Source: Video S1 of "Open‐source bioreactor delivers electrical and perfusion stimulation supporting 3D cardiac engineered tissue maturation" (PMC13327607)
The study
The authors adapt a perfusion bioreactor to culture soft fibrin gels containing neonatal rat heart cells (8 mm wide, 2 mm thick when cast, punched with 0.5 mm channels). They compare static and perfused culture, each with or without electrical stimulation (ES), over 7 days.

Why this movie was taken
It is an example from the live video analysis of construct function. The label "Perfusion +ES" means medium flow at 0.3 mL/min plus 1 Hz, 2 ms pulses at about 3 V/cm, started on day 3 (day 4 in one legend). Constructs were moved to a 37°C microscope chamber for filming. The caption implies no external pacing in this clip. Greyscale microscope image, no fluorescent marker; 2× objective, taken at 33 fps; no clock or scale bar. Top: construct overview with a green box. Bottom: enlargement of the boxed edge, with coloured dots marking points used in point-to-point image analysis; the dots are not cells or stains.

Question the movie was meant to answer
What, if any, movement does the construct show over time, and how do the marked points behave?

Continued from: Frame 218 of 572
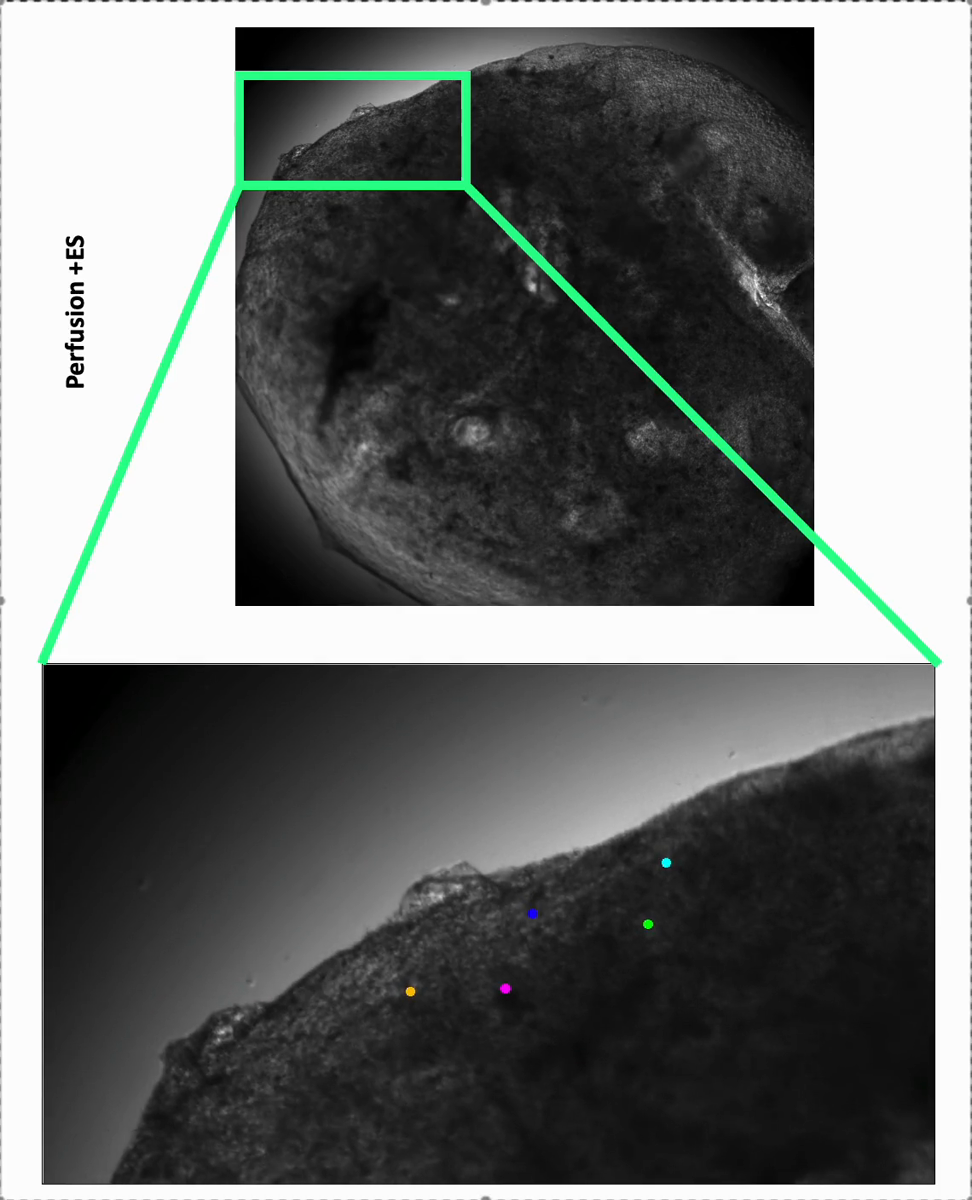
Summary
Neonatal rat heart cells in this fibrin construct produce one coordinated, reversible twitch, which the clip shows forwards, backwards, forwards and backwards again. In such tissue, excitation probably spreads through gap junctions, calcium drives sarcomere shortening, and fibrin transmits the pull. The margin is at rest through frame 14, starts inward at frame 15, peaks at frames 34–39, recoils fast through about frame 60 and settles by frame 81. One picture is then held to frame 147. From frame 148 the pictures come back in reverse order, down to the free particles in the medium, so the inward movement at frames 194–214 is the recoil run backwards. A second forward pass starts at about frame 314 and a second reversed pass at about frame 448, ending at rest.

During the twitch each recorded picture stays on screen for about five frames. If successive pictures were taken at 33 fps, shortening took about 0.15 s and the main recoil about the same, 0.3 s in all. The first pass is probably the true direction, because its inward steps are larger than its outward ones.

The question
The movie answers partly. The construct makes a coordinated inward movement and returns, with the rim and all five points travelling together. It is deformation, not a shift: the rim moves two to three times as far as the deepest gel in view, and the margin also converges along its length. Rim travel is very roughly 0.07 mm if the overview spans 6–7 mm. This is most plausibly cardiac contraction. The four apparent beats are one event, so the clip gives no rate or regularity. A companion vector-field clip of a perfusion-plus-stimulation construct shows two contractions about 30 pictures apart, near one per 0.9 s at 33 fps; it may not be the same construct or recording. This clip cannot identify which cells pull, exclude unreported pacing, or show that perfusion or stimulation caused the function, having no comparison construct.

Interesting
First, the layer beneath the rim shortens by about 5% in depth at the peak while deeper gel moves little. Active muscle concentrated near the rim, or stiffer and better anchored gel inside, could explain this; confidence is moderate. Calcium imaging with dense displacement mapping, then troponin staining, would separate active from towed tissue.

Second, the twitch is brief. From 20% of peak up, and back down to 20%, takes roughly 0.1 s each way, close to the 0.07 and 0.09 s reported for adrenaline-treated, post-mounted rat engineered heart tissue (PMC4160570). Slow calcium removal is therefore not needed to explain it; confidence is moderate, as it rests on the picture interval. Timestamped raw video with simultaneous calcium imaging would test this.

Third, the tissue returns to within about a tenth of its excursion, but some marked points do not, most clearly the deeper one farthest along the rim. That is mainly tracking slip, and the points spring back to their starting positions when the pictures reverse, so point spacings should not be read as strain. Embedded beads followed over many real beats would show whether any residual strain exists.

